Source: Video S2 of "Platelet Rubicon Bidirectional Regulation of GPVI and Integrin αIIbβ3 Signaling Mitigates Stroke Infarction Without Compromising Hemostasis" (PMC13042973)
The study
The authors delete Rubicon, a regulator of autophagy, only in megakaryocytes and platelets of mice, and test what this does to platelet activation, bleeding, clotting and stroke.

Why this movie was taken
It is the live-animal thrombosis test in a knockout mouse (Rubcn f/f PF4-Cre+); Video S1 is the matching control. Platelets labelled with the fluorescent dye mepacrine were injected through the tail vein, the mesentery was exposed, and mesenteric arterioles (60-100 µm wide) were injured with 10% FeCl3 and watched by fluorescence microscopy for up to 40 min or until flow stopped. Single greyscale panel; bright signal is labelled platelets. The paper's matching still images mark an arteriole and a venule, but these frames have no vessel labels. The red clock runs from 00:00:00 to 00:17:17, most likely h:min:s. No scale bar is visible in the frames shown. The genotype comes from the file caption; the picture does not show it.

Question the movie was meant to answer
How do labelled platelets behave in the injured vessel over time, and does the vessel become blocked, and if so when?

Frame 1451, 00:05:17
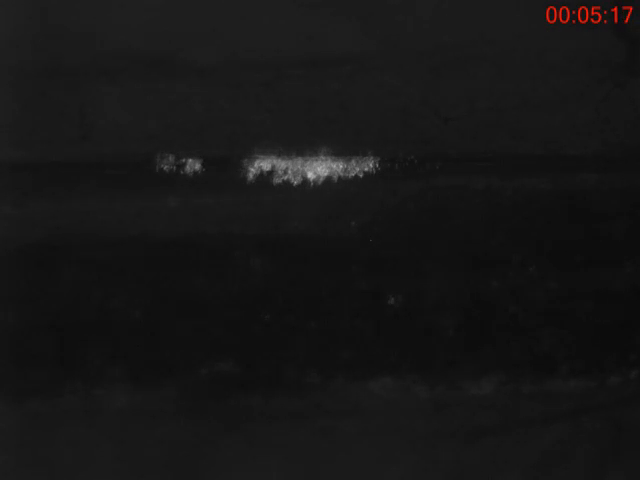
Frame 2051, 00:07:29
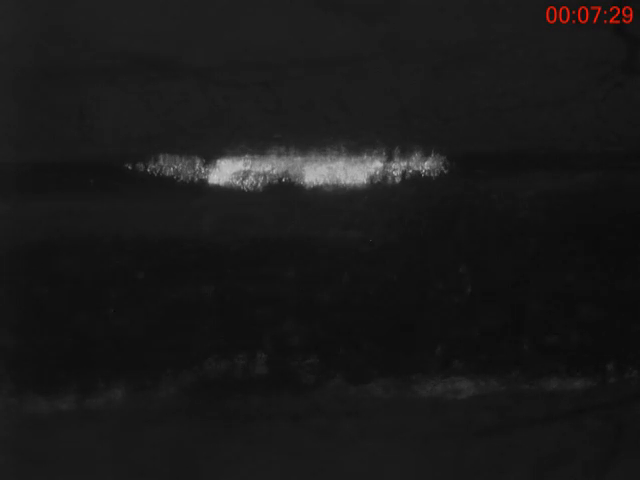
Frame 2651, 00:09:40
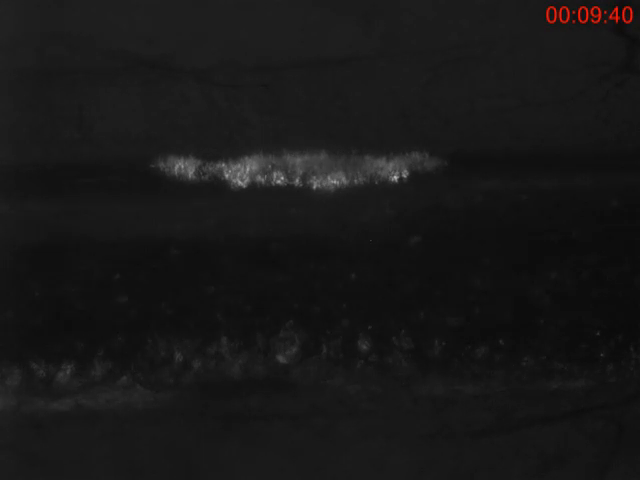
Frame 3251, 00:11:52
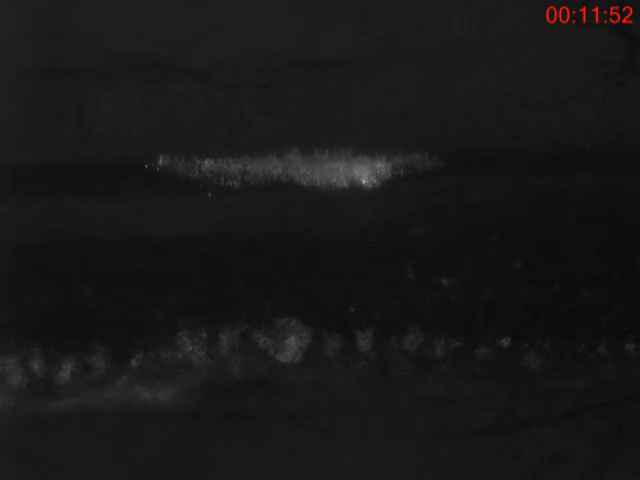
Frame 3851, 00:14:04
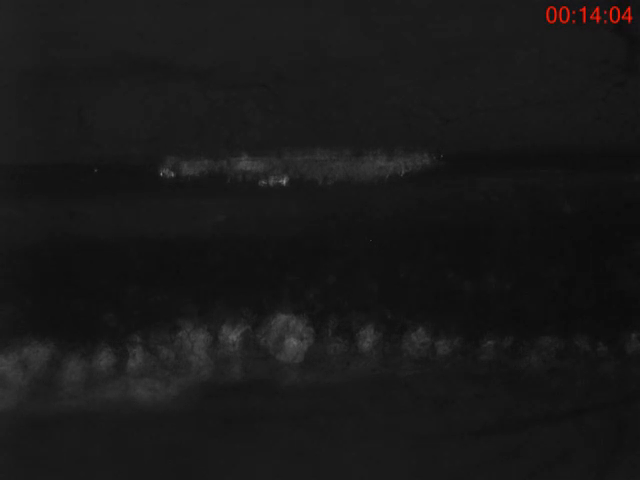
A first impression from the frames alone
A bright-to-dim front moves upstream twice through a nearly fixed thrombus. Seen: from 07:29 to 08:53 the downstream part turns from smooth and bright to dim and granular, and the remaining bright zone ends near the upstream end. From 10:23 to 13:20 a second bright zone is displaced the same way, against the direction of clump sliding. Established: mepacrine is concentrated in platelet dense granules and leaves when they secrete. Inference: besides downstream erosion with new upstream deposition, this could be a secretion front in which each zone packs, releases dye and dims. Brief dequenching of released dye could even explain the smooth bright phase. The repetition in the same direction argues against random shedding.

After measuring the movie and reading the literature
Clot's bright patch relays upstream as platelets turn over
In one injured mouse arteriole the brightest part of the clot shifted against the inferred direction of blood flow in two of three fading episodes, as a relay of patches whose fine texture was mostly replaced, so it looks more like platelets leaving and re-depositing than a wave of granule release.

Stated first: the test the secretion-front idea needs, a surface label with P-selectin, cannot be done on this movie, and the two tests that could be done came out against it.

Labelled platelets built a long clot in the narrow vessel, whose brightness rose and fell in cycles. The first reader saw a bright-to-dim front move upstream twice and suggested that platelets release their dye in a wave.

The upstream shift of the bright envelope is there, in two of three fading episodes. Moving texture went left and almost never right, so right is inferred to be upstream. The brightness centroid moved right at about 9 and 15 px/min in the first two falls, and hardly at all in the third.

It is not one front. Inside patches, peak brightness passed downstream, and fine-scale motion in the kymograph was zero or downstream while the coarse envelope went upstream. The second 'front' includes a fresh patch that assembled upstream around 12 min.

Do the same platelets stay and dim? Mostly not. Of 41 fading windows followed for half a minute, 3 kept their texture in place and 25 had largely lost it. The same test recovers an injected pure dimming, and it finds in-place fading in the WT clot, 12 of 13 windows over one minute. In none of 34 rising windows did the old pattern strengthen, while new speckles appeared at the lumen edge. So the outline is nearly fixed but the contents turn over, during growth as well as fading.

Several results sit less well with turnover. The decline is smooth, with large steps carrying at most 24%, so platelets would have to leave singly or in small groups, which was not seen. Three windows do dim in place. Weak signal, movement or focus change also lower texture correlation. Tissue sharpness was steady, but local depth is untested. Venule clumps are an imperfect bleaching control: most kept or gained signal, one lost up to 41% in a minute.

The WT clot also shifts its brightness towards one end, but its flow direction was not measured, so the relay is counted in one vessel only. WT thrombi in Video S5 did not fade, with dye in the perfusate.

The source paper reports delayed occlusion and more emboli, which fits an unstable clot; its Fig. 2D knockout stills also show the bright part at one end at 10 min. Growth and shrinkage of arterial thrombi are known, and upstream growth against downstream drift has been modelled.

Verdict: likely turnover with upstream redeposition in this one vessel; cause not tested; a secretion front is unlikely.

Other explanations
1. Conducted secretion front (5%). Needs (a) an ordered front, (b) fixed platelets that dim. (a) came out against: downstream order inside patches, no shift in episode 3. (b) came out against in 38 of 41 windows. For: smooth decline. Needed and impossible here: P-selectin plus a surface label. Dequenching inside fixed granules is not supported (0 of 34 windows gain); diffuse released dye would leave no texture and is not excluded by this test.

2. Local in-place dye loss without a front, mixed with turnover (20%). For: 3 of 41 windows, all at x=260; WT fades in place. Same-pixel speckle contrast falls 23.3->11.4 in 1.25 min, but that cannot separate dimming from replacement.

3. Local thickness or focus change (7%). Tissue fine contrast is steady at 0.31-0.37; local depth is untested. The clot fills its band, so constant width does not exclude loss of depth.

4. Bleaching (3%). Most venule windows lose little or gain over half a minute, although clump c370 fell to x0.74 and x0.59 over 0.5-1 min, and replenishment weakens this control. WT fade is 1.5-2.9 min in the small outlying clumps, 4-6.6 min in the main clot. S5 WT keeps gain 1.02, under a different labelling scheme.

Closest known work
PMC13004377 (passages opened) is nearest: non-occlusive arterial thrombi grow, shrink, then stabilise; a model explains it by a burst of ADP and dense-granule depletion, with thrombin generated in the upstream half. Same: growth then loss in a flowing arteriole. Differs: laser injury and modelling, no repeated upstream relay in the passages read.
PMC4627739 (passages opened): adhesion model in which growth would oppose the flow unless adhering platelets are moved downstream. Same: upstream growth against downstream drift. Differs: theory.
PMC4340400 (passages opened): more embolization after FeCl3 in a dense-granule secretion mutant. Differs: carotid, no front.
PMC5576334 (passages opened): unstable carotid thrombi in a beta3 mutant. Differs: calcein or GFP label.
PMC7664321 (opened, keywords gave no match).
Left as new: only the description of an upstream relay in two episodes of one vessel.

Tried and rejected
My first draft gave in-place dye loss a larger share on the strength of one column (x=240, 8.3-8.8 min, correlation 0.87). Counting all windows showed that to be the exception, so the claim was narrowed and the verdict on the secretion idea lowered. The first crop and kymograph missed the upper half of the clot and were replaced. Width as a test of mass was set aside. Mild pile-up of intensities near 170-183 at peaks may contribute to the 'smooth' look. Sudden large emboli as the main loss were rejected. The pattern gain is lowered by any texture exchange, so gain below 1 alone does not exclude dequenching. Full-rate tracking was not possible, as every 8th frame is kept; WT flow direction was not measured.

